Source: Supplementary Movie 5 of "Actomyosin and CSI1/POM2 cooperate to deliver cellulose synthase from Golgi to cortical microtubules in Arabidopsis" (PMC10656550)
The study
The authors film fluorescently tagged proteins in living Arabidopsis epidermal cells to ask how cellulose synthase, which makes cellulose at the plasma membrane, leaves the Golgi. Besides the Golgi and plasma membrane, cellulose synthase was already known to occur in small compartments near the cell surface.

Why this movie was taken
Most of the imaging uses dark-grown hypocotyls; this movie looks at another cell type, epidermal cells at the base of leaf petioles of light-grown seedlings (10 days old, no stress treatment stated). The figure numbers cited for this movie and the next one, filmed under carbon limitation, disagree, so the growth condition is slightly uncertain. Single merged panel: GFP-STL2 (green), the STELLO2 protein, found at the Golgi; tdt-CesA6 (magenta), a cellulose synthase subunit; overlap looks white. The yellow arrow, by the convention of the paper's figures, marks a Golgi body; the yellow arrowhead is also an added pointer. Printed clock 0 to 26 s, 14 frames, about 2 s apart. Scale bar 2 µm.

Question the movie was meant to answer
How do the two labels at the marked Golgi body, and any small labelled compartments near it, behave over time in these cells?

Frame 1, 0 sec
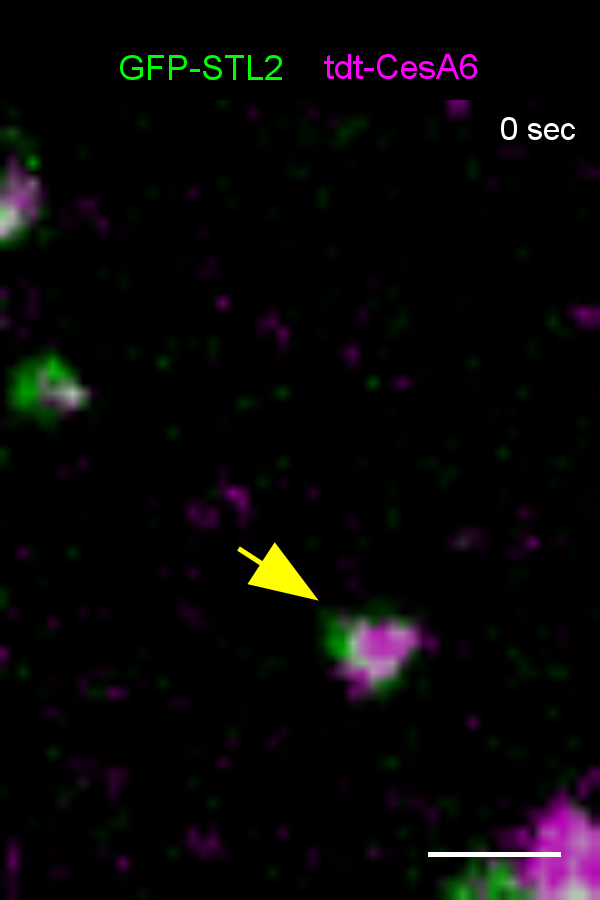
In these petiole epidermal cells, cellulose synthase is being processed in Golgi stacks for delivery to the plasma membrane, where it spins cellulose into the wall. From other work, CesA subunits assemble into complexes in the Golgi with the help of STELLO proteins, leave from the trans side or the trans-Golgi network, and reach the surface by exocytosis. Plant Golgi are separate stacks that myosin carries along actin, so each works as a small mobile factory. GFP-STL2 reports the Golgi and tdt-CesA6 the cargo; the test is whether CesA6 leaves alone or in a carrier that also holds STL2.

At this moment the marked Golgi body, about 1.4 µm across, is loaded with CesA6. The two proteins overlap only partly: STL2 alone occupies one flank, and CesA6 dominates the middle and the opposite side. Neighbouring Golgi show a similar offset with different proportions of the two. This probably reflects different cisternae along the stack, with CesA6 extending toward the exit side, although a tilted stack or movement between channel exposures could add to it.

No distinct double-labelled compartment has clearly separated from the marked Golgi. The faint CesA6 spots around it could be complexes at the membrane, small compartments or noise; one frame cannot distinguish them.

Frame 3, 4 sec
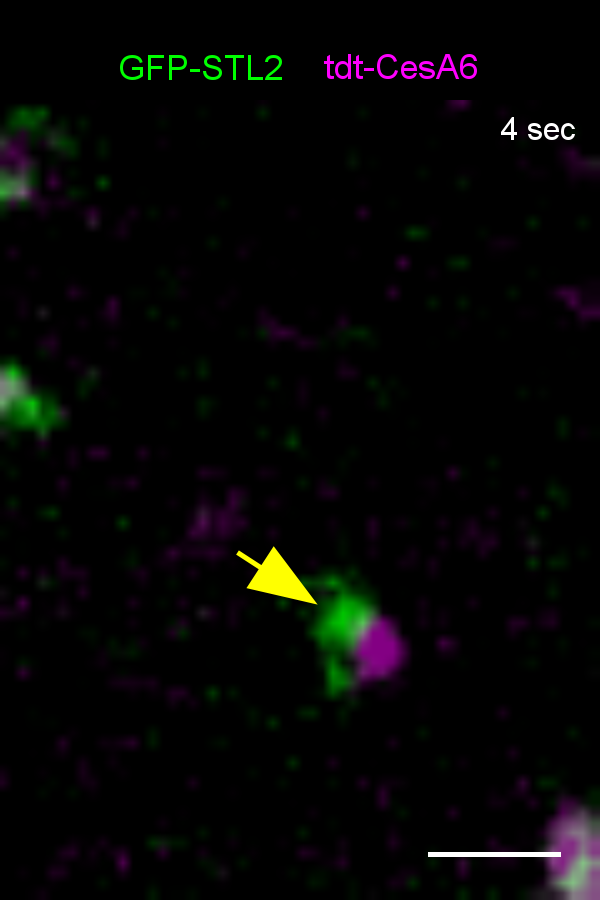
The marked Golgi body stays within about half a micrometre of its starting place, but its two protein domains change position around each other. CesA6 lies at one end at 2 s with STL2 trailing behind, then on the opposite flank at 4 s as a compact domain just under 1 µm across, almost free of STL2 but still touching it. The stack is probably tumbling, perhaps under uneven actin–myosin pulling, so that we now see it more edge-on. A CesA6-rich trans side or attached trans-Golgi network would then stand apart from STL2-rich cisternae.

A neighbouring Golgi also swaps the side its CesA6 occupies, but in a different direction, which argues against whole-field drift. Jitter between channel exposures could still exaggerate the separation.

The small STL2 lobe remains beside the main body, perhaps a cisternal rim or a short extension. It carries little CesA6 and has not clearly detached, so no double-labelled carrier has left yet.

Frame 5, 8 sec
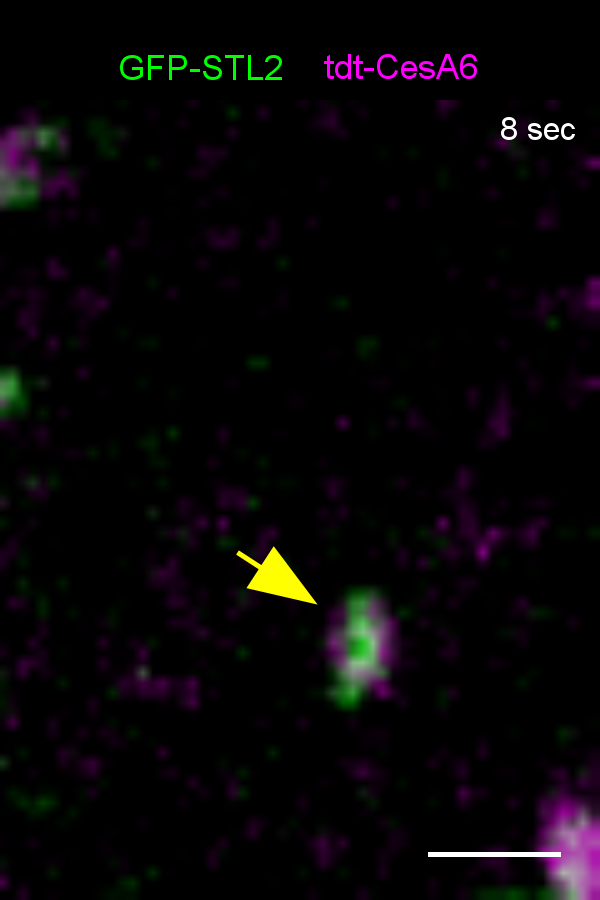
The marked Golgi body keeps its CesA6. The compact domain that stood beside the STL2 region at 4 s becomes a crescent overlapping it at 6 s, and by 8 s both proteins share one elongated body about 1.8 by 1 µm. Moving that much protein between cisternae would probably take longer than 4 s, so the stack has more likely turned relative to our view. Movement between channel exposures remains possible, and the earlier near-complete separation may have overstated the distance between the domains.

CesA6 now flanks a central STL2 strip on both sides, which a simple edge-on stack with CesA6 only on its trans side would not give. CesA6 may be enriched at the cisternal rims, seen obliquely; from other work, CesA-labelled Golgi can look ring-shaped (PMC4906169).

The STL2 lobe persists at one end, still attached and poor in CesA6. Two faint CesA6 patches about 3 µm from the stack recur in nearly the same places through most frames, without detectable STL2. They are probably complexes at the plasma membrane or small cortical compartments rather than noise, and neither is seen to come from this Golgi.

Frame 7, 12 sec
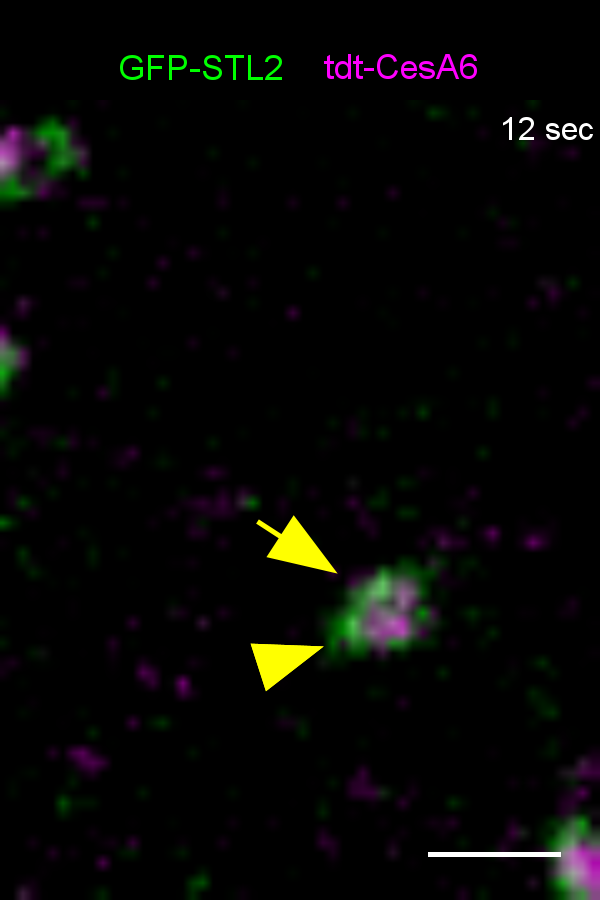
The marked Golgi body turns a broader face toward us as it drifts about half a micrometre, probably carried or rotated along actin. The narrow stack of 8 s becomes a rounder body about 1.4 µm across, with STL2 forming a broken ring around a CesA6-rich centre at 10 s and still largely enclosing it at 12 s. A neighbouring Golgi also shows a partial STL2 ring at 12 s. This weakens my earlier suggestion that CesA6 is enriched at the rims; STL2 at cisternal margins, with CesA6 nearer the middle or on an overlying trans face, fits better. CesA6 fringing one flank at 10 s is gone by 12 s, so that offset may partly be motion during the scan.

The STL2 lobe, now marked by the arrowhead, protrudes most clearly at 10 s and is dimmer but still joined to the stack at 12 s. Its outer part holds little detectable CesA6. It could be a budding compartment or a stretched cisternal edge; no release has occurred.

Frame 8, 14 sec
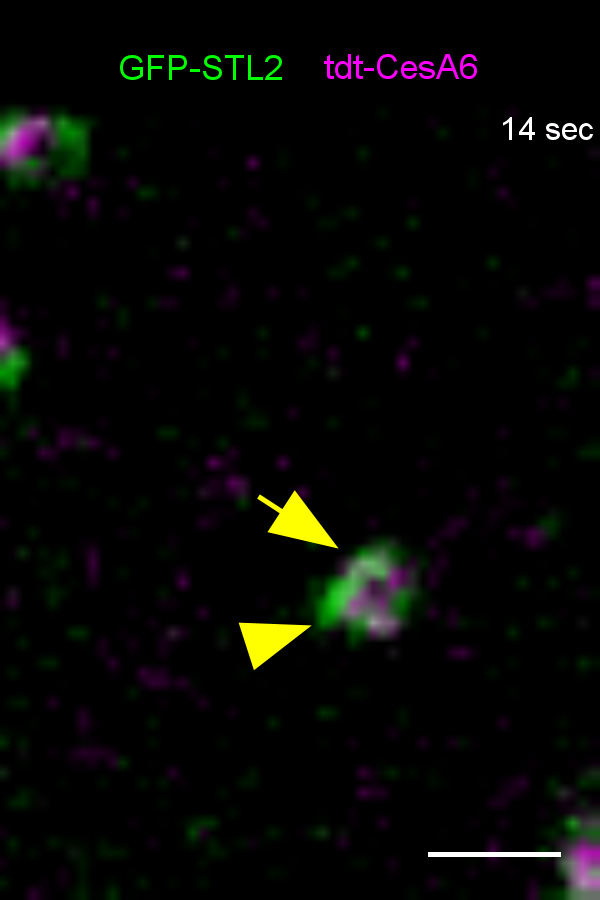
The marked Golgi body moves about 0.4 µm. Two of its neighbours shift by only about 0.1 µm, and a third moves about 0.25 µm in a somewhat different direction, so the stack itself is mostly being carried, at roughly 0.2 µm/s. That is slow for a Golgi on actin (about 0.7 µm/s on average in tobacco leaf cells, PMC8514473), and more like local wiggling than a long directed run.

It still shows a broad face, but CesA6 no longer fills the middle. Both proteins now lie around a small dim centre, with STL2 and CesA6 overlapping on opposite arcs and CesA6 alone on part of one side. This weakens my 12 s suggestion of a CesA6-rich core and brings back CesA6 enrichment near the rims, though the dim spot is close to the resolution and noise limits. A slight tilt or focus change could expose a different cisterna without any protein moving.

The STL2 lobe at the arrowhead becomes brighter, still poor in CesA6. STL2 may be concentrating there, or the lobe may have come into better focus. It remains broadly joined to the stack, so nothing has been released.

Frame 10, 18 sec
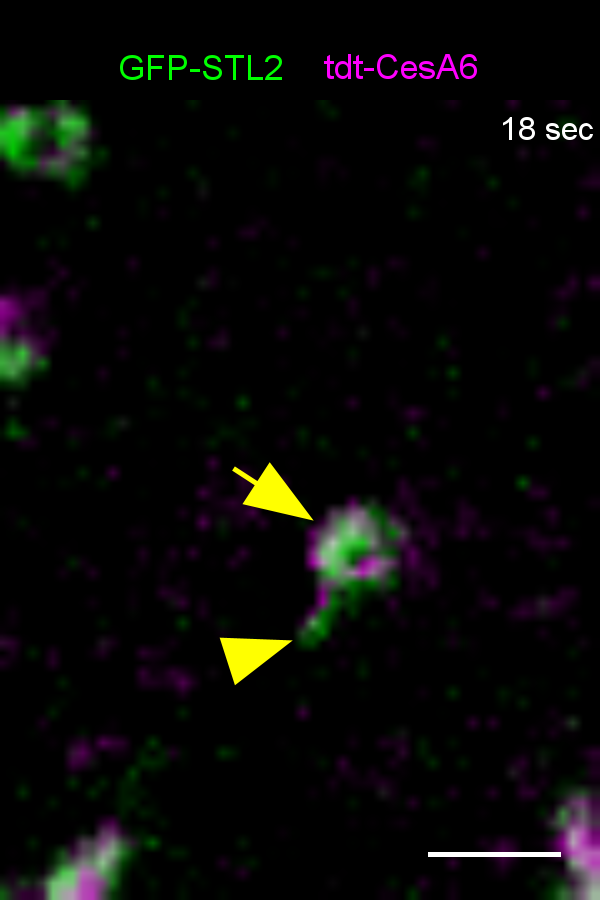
The marked Golgi body draws out a membrane tubule. The STL2 lobe at the arrowhead narrows into a short stub by 16 s, and by 18 s it is a strand about 1 µm long, still joined to the stack. Most of the lengthening comes in the last 2 s, as the stack moves roughly 0.5 µm one way and the tip about 0.3 µm the other. A tip merely left behind would not do this, so probably the tip is pulled or held, perhaps by actin–myosin, a cortical microtubule or ER, while the stack is carried off.

CesA6 is now detectable in the extension, along one side near the neck and overlapping STL2 near the tip. My earlier description of a CesA6-poor lobe therefore no longer holds, though the side-by-side offset may be motion between channel exposures. This makes a carrier holding both proteins plausible, but it has not separated, and the tubule could still retract.

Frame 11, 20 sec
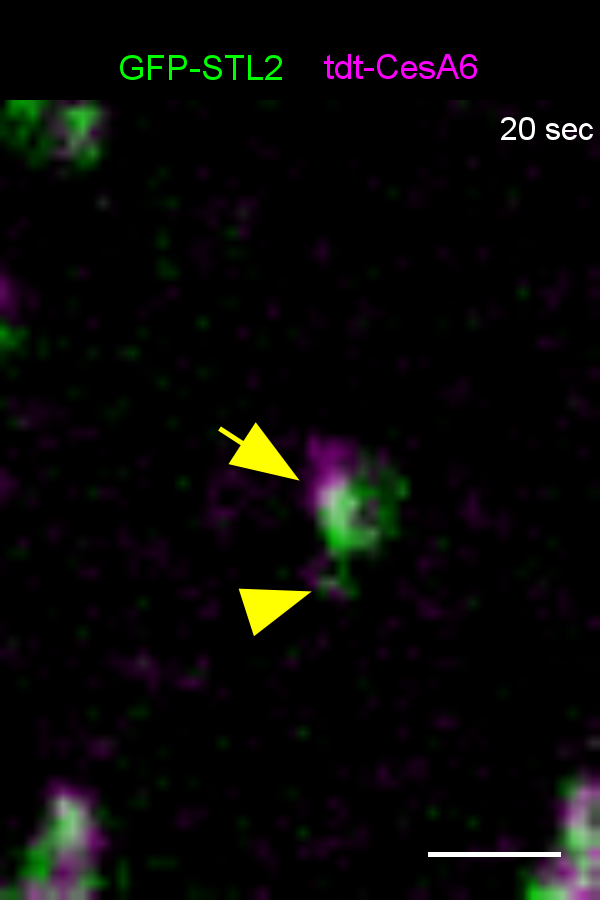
The marked Golgi body keeps its extension, but the connection thins. The broad strand of 18 s is now a faint STL2 thread, near the resolution limit and holding about half as much STL2 at its narrowest point, leading to a small swelling at the arrowhead. Both proteins are at this tip, overlapping in part, with CesA6 also beside it. That looks like a double-labelled carrier on a narrowing neck, although a tubule tilting out of focus would also dim.

The tip no longer moves away. It travels about 0.9 µm, farther than the stack's roughly 0.5 µm, and ends about 0.4 µm closer to the stack's STL2 centre, so any anchor has probably slipped or let go and the tubule has partly drawn back. The neighbouring Golgi shift roughly the same way, so part of the movement is shared cytoplasmic or sample drift; the change in spacing is the safer measure.

CesA6 also forms a cap beyond the STL2 ring, on the side toward which the stack is travelling. This could be a tilted trans side or attached trans-Golgi network, but a stack moving between the STL2 and CesA6 exposures would give the same offset. Scission is not established.

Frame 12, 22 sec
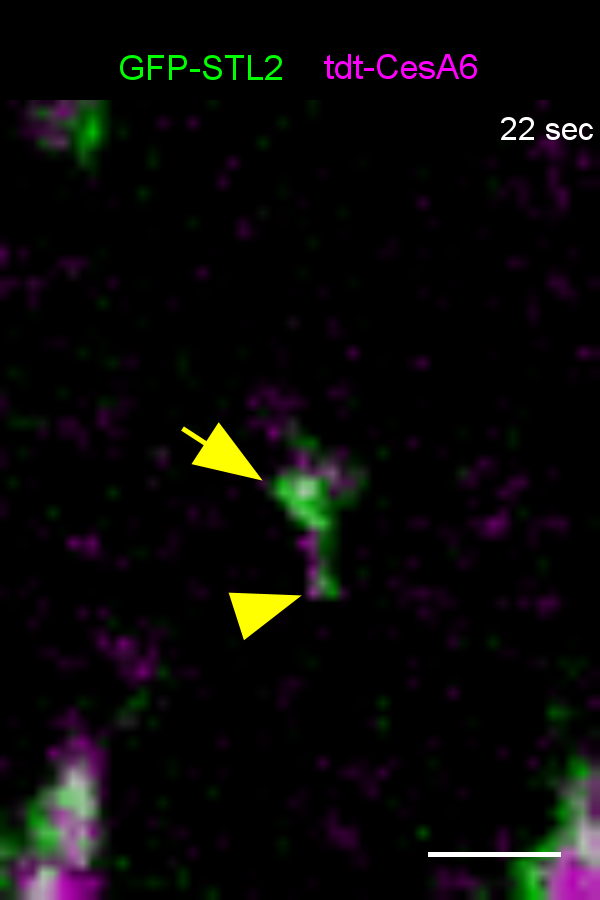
The marked Golgi body pulls away from its tubule's tip again. The stack shifts about 0.6 µm, while the tip at the arrowhead moves only about 0.2 µm, so their spacing grows by about 0.3 µm, to roughly 1.4 µm. Neighbouring Golgi do not make the same shift. A moving stack with a nearly fixed tip fits tension on a tethered tubule, perhaps held by cortical cytoskeleton or ER, so after slipping at 20 s the tip is probably held again.

The neck has not recovered. It is longer and slightly broader than the thread of 20 s but dimmer, and its narrowest point holds about the same small amount of STL2, near half that at 18 s. The clear change is in the cargo: CesA6, faint in the neck at 20 s, now runs beside the STL2 along the whole strand and overlaps it near the tip. CesA6 may have moved in from the stack or come into focus. Both proteins are in the extension, but no carrier is free.

The stack looks smaller and irregular and its CesA6 cap has mostly disappeared, probably through tilting or leaving focus rather than export within 2 s.

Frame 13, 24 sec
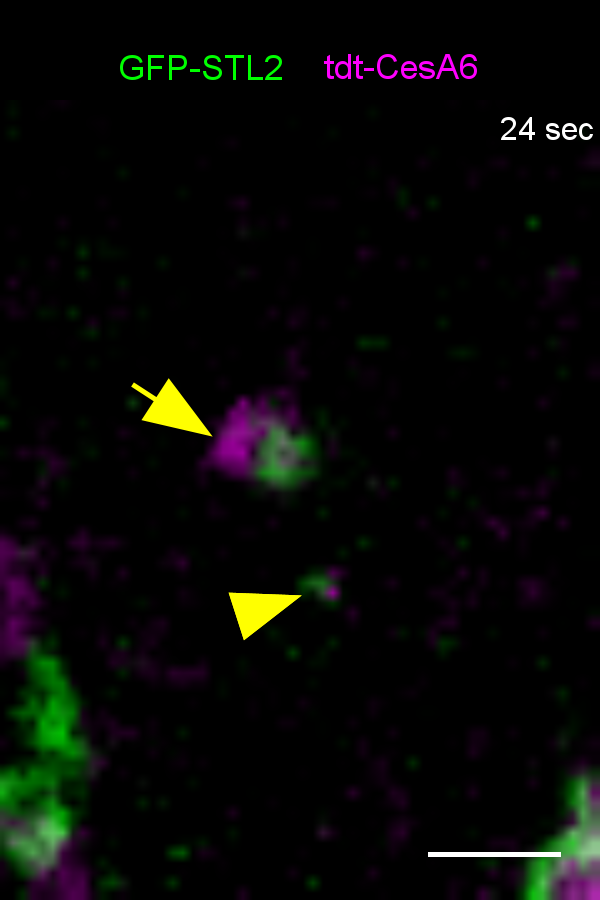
The marked Golgi body appears to have shed the tip of its tubule as a small separate compartment. The stack moves another 0.7–1 µm away while the tip stays within about 0.1 µm of its 22 s position, and the strand joining them gives way to a gap of about 1 µm with no label above background. A moving stack pulling against a tethered tip would stretch and thin the neck until it breaks, probably helped by membrane-cutting proteins not labelled here. A thread too thin or out of focus to detect remains possible, so the next frame matters.

The remnant, about 0.5 µm across, holds both STL2 and CesA6, side by side with slight overlap. This supports a carrier containing both proteins, rather than CesA6 leaving alone. Its fate is unknown.

Most CesA6 stays with the stack. That return of signal supports my view that its loss at 22 s was tilt or focus, not export. The CesA6 forms a broad domain about half a micrometre from the STL2 ring, on the side toward which the fast-moving stack has been travelling, so much of this offset may be motion between the two exposures rather than separate cisternae.

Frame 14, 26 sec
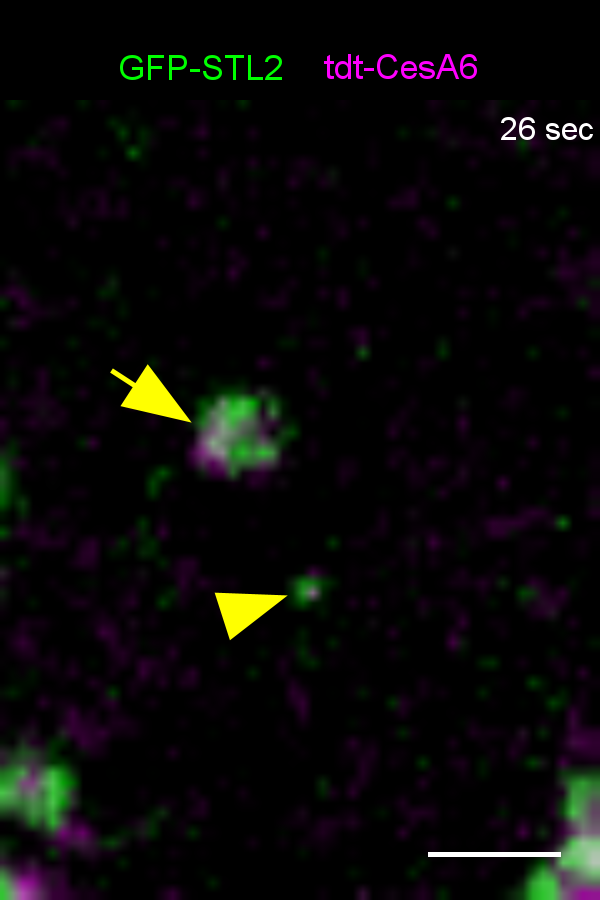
The small compartment stays separate from the marked Golgi body, which strengthens the case that the tubule was cut by 24 s. The gap remains free of detectable connecting label and widens to about 1.4 µm, as the stack moves on while the compartment shifts only about 0.2 µm. A thread below detection still cannot be fully excluded.

The compartment is now a compact spot about 0.5 µm across, with CesA6 lying within the STL2 signal rather than beside it. A severed tubule end would probably round up like this, and the tighter overlap suggests the earlier offset was partly motion between channel exposures. STL2 therefore appears to leave the Golgi together with CesA6. Its near-stationary position fits cortical tethering, but the movie ends before any delivery to the plasma membrane or return to a Golgi.

The stack still holds CesA6, now mostly overlapping patchy STL2. Its broad CesA6 cap has largely merged with the STL2 signal, which fits a turn of the stack or less movement between exposures better than export. This is one event, in uncertain growth conditions.

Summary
Golgi stacks in these petiole cells carry CesA6 toward export while moving through the cytoplasm. In other work, STELLO proteins help CesA6 complexes assemble there before delivery to the plasma membrane. From 0 to 8 s the marked stack wiggles and may tumble, so STL2 and CesA6 trade sides and then overlap. From 10 to 14 s it shows a broader, ring-like face, with an STL2 lobe attached at one edge. By 18 s the lobe has become a tubule about 1 µm long, holding STL2 and detectable CesA6. At 20 s the neck thins to about half its STL2 while the tip slips about 0.4 µm back toward the stack. At 22 s the stack pulls away again, the neck is no richer in STL2, and CesA6 runs along it. By 24 s the strand has given way to a gap, and at 26 s a compact double-labelled compartment, about 0.5 µm across, lies roughly 1.4 µm from the stack's edge. Most CesA6 stays with the Golgi. The simplest reading is that the stack's motion stretched a held tubule until its end was cut off.

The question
The movie answers partly. The two labels remain together at the marked Golgi throughout, with shifting, incomplete overlap. One small compartment carrying both arises from that Golgi: the extension is joined at 18–22 s and separate at 24–26 s. STL2 can therefore accompany CesA6 out of the stack in this cell type. Two faint CesA6 patches about 3 µm away, without detectable STL2, recur in place until about 20 s and are not seen to leave a Golgi. The separation is convincing but rests on two frames, and a thread too faint or out of focus to detect cannot be excluded. CesA6 tends to lie on the side toward which the stack is moving, so much of the side-by-side offset may be motion between channel exposures. The movie does not show the compartment's identity or fate, how common such events are, or, given the uncertain growth condition, what triggers them.

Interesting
First, the tip moves only 0.1–0.2 µm per frame at 22–26 s while the stack leaves, suggesting a tether. Small CesA compartments are known to pause at cortical microtubules (PMC3952479), and in a companion movie of this study with cytoskeletal markers the tubule tip sits at a microtubule while the Golgi moves along actin. I am moderately confident of the tension here, though the tip's slip at 20 s shows that any hold is imperfect. Imaging these petiole cells with cytoskeleton markers, plus latrunculin or oryzalin, would test it.

Second, an STL2 lobe poor in CesA6 is visible from 2–4 s, but CesA6 is clear in the extension only at 18 s and along the whole neck only at 22 s. STL2-bearing membrane might extend before cargo enters. Confidence is low, because focus and noise could hide CesA6, and the early lobe may not be the one that extends. Simultaneous two-channel imaging of many events, with intensity measured along the tubule, would help.

Third, the neck's STL2 halves between 18 and 20 s, stays low at 22 s and is gone at 24 s, so thinning comes at least 2 s before the break rather than reversing. Confidence is low, since focus could contribute. Fast volumetric imaging with a membrane marker and a tagged dynamin-related protein, plus inhibition of the latter, could distinguish mechanical rupture from active scission.

